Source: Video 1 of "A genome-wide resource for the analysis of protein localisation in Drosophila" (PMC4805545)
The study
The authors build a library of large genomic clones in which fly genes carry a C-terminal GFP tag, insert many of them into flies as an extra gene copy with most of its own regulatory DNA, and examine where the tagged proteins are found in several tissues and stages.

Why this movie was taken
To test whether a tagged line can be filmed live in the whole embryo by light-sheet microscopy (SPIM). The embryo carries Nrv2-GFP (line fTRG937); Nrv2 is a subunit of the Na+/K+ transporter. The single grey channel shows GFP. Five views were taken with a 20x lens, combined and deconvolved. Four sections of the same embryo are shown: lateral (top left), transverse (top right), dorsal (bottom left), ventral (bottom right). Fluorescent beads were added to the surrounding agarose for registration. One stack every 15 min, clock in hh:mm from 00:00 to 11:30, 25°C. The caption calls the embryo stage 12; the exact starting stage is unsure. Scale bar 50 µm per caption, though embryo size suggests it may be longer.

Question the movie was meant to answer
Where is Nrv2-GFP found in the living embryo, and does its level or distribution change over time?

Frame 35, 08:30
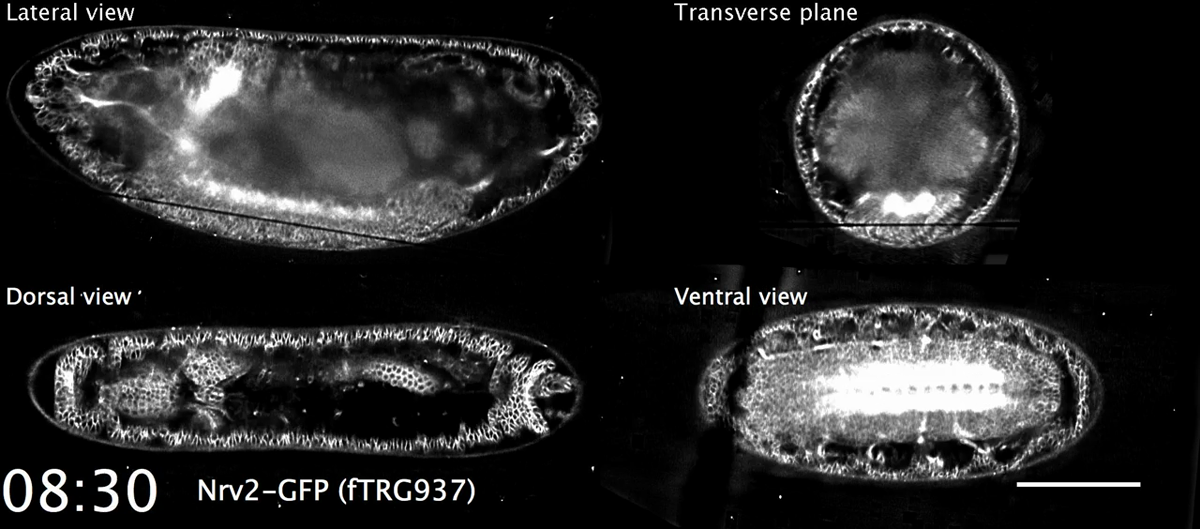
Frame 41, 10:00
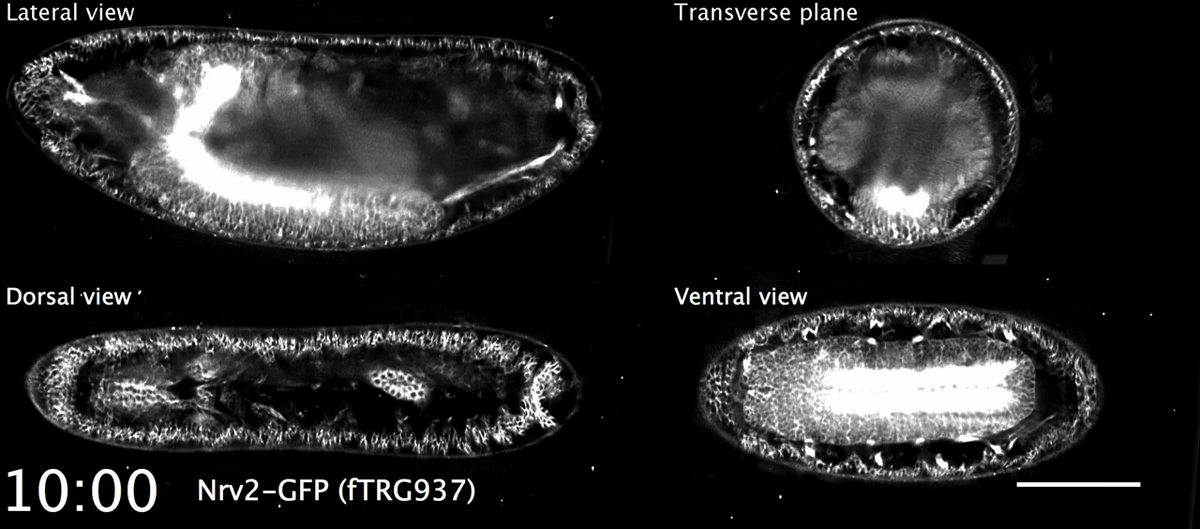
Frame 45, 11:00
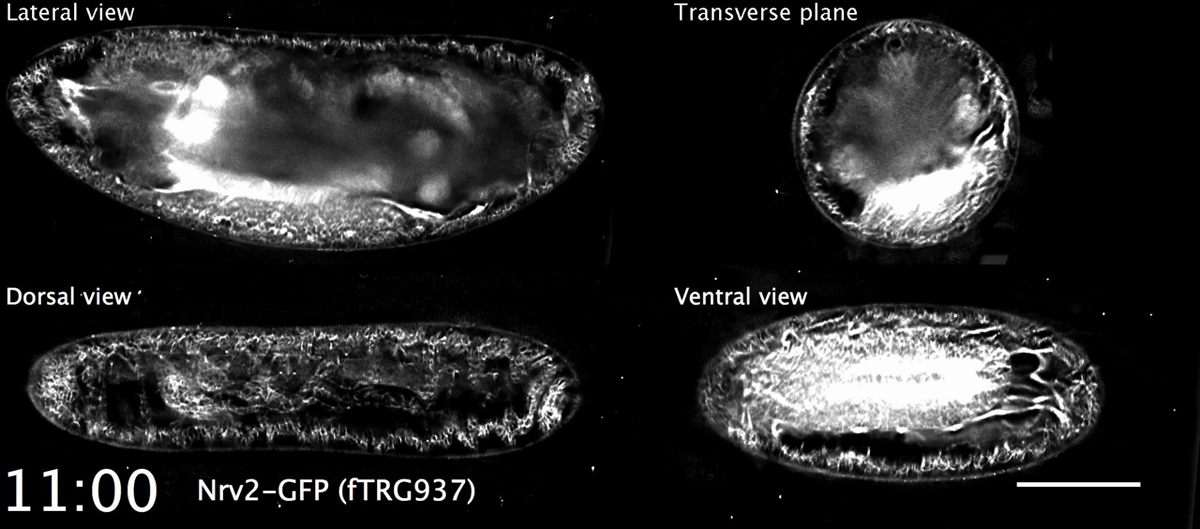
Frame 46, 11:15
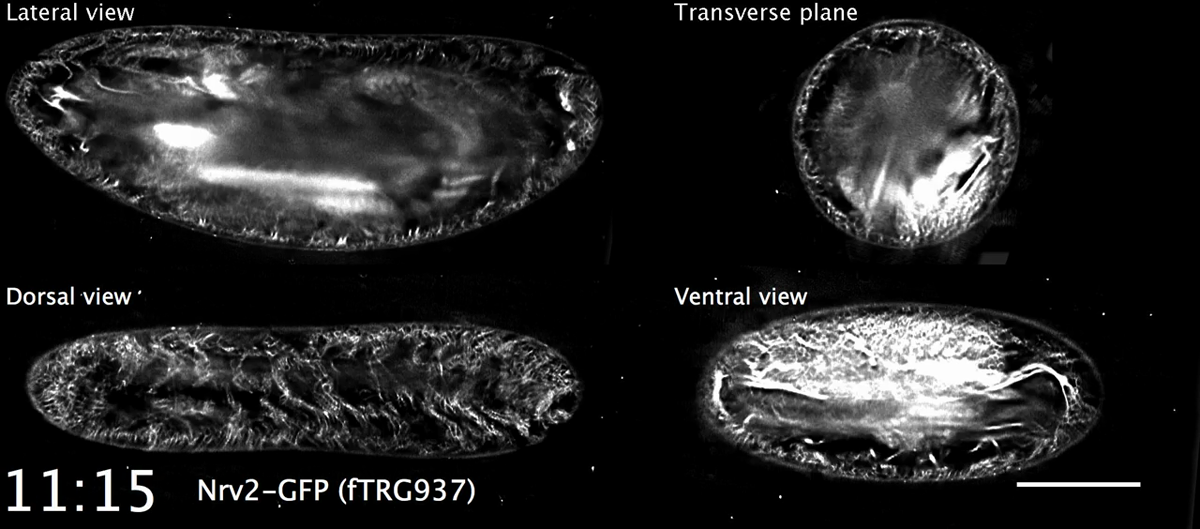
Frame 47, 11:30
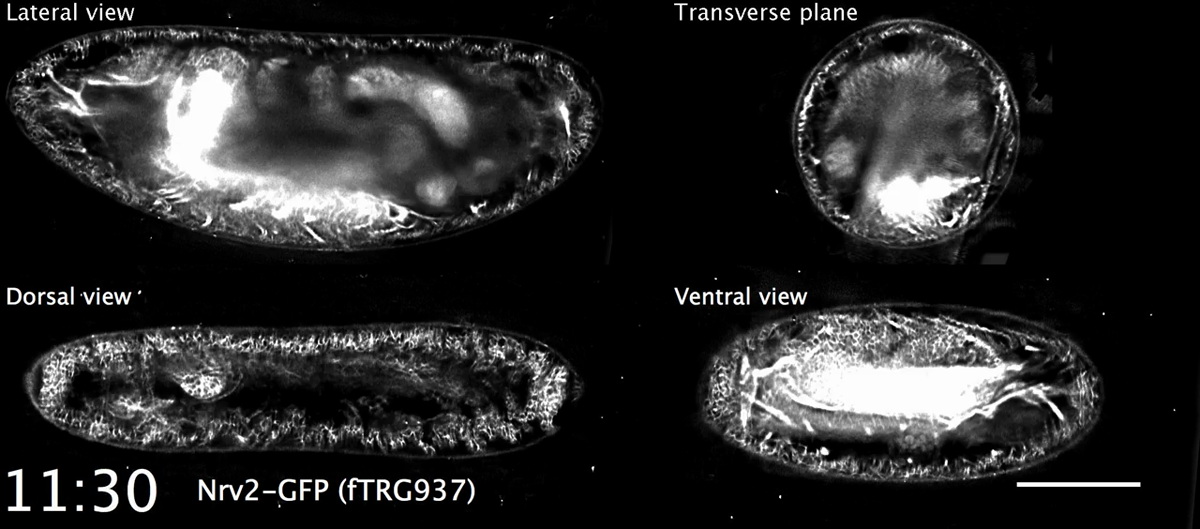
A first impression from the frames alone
Second, later wave of Nrv2 as a honeycomb around neuronal cell bodies, steepest at about 10:00–10:45. Seen: outlines around cord cell bodies climb from about 08:30. Between 10:00 and 10:45 they form a bright cell-sized mesh, also present in transverse section. Inference: this fits cortex glia wrapping somata or late Nrv2 delivery to neuronal surfaces, and its timing invites comparison with blood-brain barrier maturation. Glow from saturated neuropil and section changes could exaggerate it.

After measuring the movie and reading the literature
Cord cell outlines brighten early, jump late
In one fly embryo, a sodium-potassium pump subunit already outlines nerve-cord cells by 05:30-06:00 on the clock and brightens for hours; a late jump at about 10:15-10:45 is measurable, but one embryo and three frames cannot show whether it is more protein or a change in the tissue and section.

Limits first: this is one embryo, the late step rests on three frames, and no cord membrane marker or second Nrv2 movie exists to test its cause.

Nrv2 is a sodium-potassium pump subunit in the plasma membrane. The first reader saw a later wave outlining cord cell bodies from 08:30, steepest at 10:00-10:45, and suggested cortex glia or late delivery to neurons.

The brightening is there. Anterior cell-body signal rises from 91 at 06:00 to 150 at 10:00 and 194 at 10:45, and lateral and transverse sections also rise. But the honeycomb does not begin at 08:30. It is visible by 05:30-06:00, the paper shows it at 06:00 in Figure 4C, and its fine contrast climbs from 04:45. The 08:30 frame itself is a single-frame anomaly.

The late step deserves more credit than I first gave it. Medians, little affected by clipping, rise in 4 of 4 cord samples, and so does the clip-resistant part of the mesh, while it falls in 2 of 2 epidermal samples. Full mesh contrast rises in 3 of 4 and is flat at the cord tip. Neuropil glow is a poor explanation: spaces beside the cord stay dark, and added haze does not create outlines.

Whether this is a second wave of protein remains open. If data end at 10:00, 0 of 12 cord fits prefer a change in slope; if they end at 10:45, 3 of 4 medians do, but only 2 of 8 mesh fits, one of them downward. The rise is not uniform either, since mean signal accelerates at 06:30-07:30. Most of the late median jump occurs between 10:15 and 10:30, stops by 10:45 and reverses at 11:00 in all four samples. That suits a change in the tissue or section better than steady delivery: the cord is apparently shortening and structures soon smear. Yolk signal rises over the same frames too. I put this at about 0.6 and a true late gain at about 0.3. Coarse radial strands at 10:00-10:45 could be glia or neurite bundles; one channel cannot tell.

The paper already reports membrane label and a CNS increase; its stills end at 06:45. The nearest other work places Nrv2 in larval cortical glia and ensheathing glia, and a trap line labels CNS and motor axons. What is left as new is only the timing and size of the late step. Barrier function was not measured, so no link to blood-brain barrier maturation can be drawn.

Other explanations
1. A true late gain in Nrv2 in neurons or cortex glia, about 0.3. For: late mesh rise in 4 of 4 cord samples with epidermal mesh falling; coarse radial strands in transverse sections at 10:00-10:45; Nrv2 is in larval cortical glia. Against: three frames, mostly a one-interval jump, full mesh SD flat at the tip.
2. Pure glow from saturated neuropil, about 0.05. Against: darkest patches beside the transverse cord at 14-26 px read 0-31 in frames 39-44; added haze does not make mesh. Limit: deconvolution can blacken gaps; local blur may lift the floor.
3. Global gain change, unlikely: bead median 125-146 over frames 37-43 without an upward step; dorsal epidermis median falls 44 to 37. Against this dismissal: ventral epidermis median rises 47 to 52, and yolk signal rises 61 to 85 over 10:00-10:30.
4. Denser packing as the cord shortens: may contribute. Autocorrelation half-width stays 1.50-1.60 px in frames 32-44, but no neighbour peak was resolved, so this is not tested.
5. Blood-brain barrier maturation: not tested; no barrier measurement, and surface glia form the barrier.

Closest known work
Nearest: PMC4805545 (source, opened): same embryo, membrane label and CNS increase reported. Left over: timing and size of the late step in the cell-body layer.
PMC10165541 (opened, passages): Nrv2::YFP protein and mRNA overlap a pan-glial marker in larval neuropil and cortical glia; larval, no time course.
PMC4197710 (opened, passages): Nrv2 trap CPTI-001459 labels CNS and motor axons in first-instar larvae; no cell-body time course.
PMC8569210 (opened, passages): Nrv2 on the basolateral face of larval ensheathing glia, which do not yet cover the neuropil at stage 16.
PMC4231875 (opened, passages): review; Nrv2 in septate junctions of subperineurial glia.
PMC4197678 not available; PMC10619882 opened, no nrv2 match.

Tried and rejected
First reading, that clipping makes the late step: dropped after medians and lower-half mesh also rose. Breakpoint search in a check could not place a break after 10:00, so it was repeated with later breaks and four end times. Maximum-minus-minimum contrast: maxima clip late. Cell spacing: no neighbour peak. Distance shells around neuropil: the mask swallows bright cortex after 10:15. Fixed flank box: cord rolls out of it around 07:00-07:45. Brain mesh in dorsal view: plane changes too much. Gsb-n movie: different protein. Searches for an embryonic Nrv2 cortex-glia time course found none.

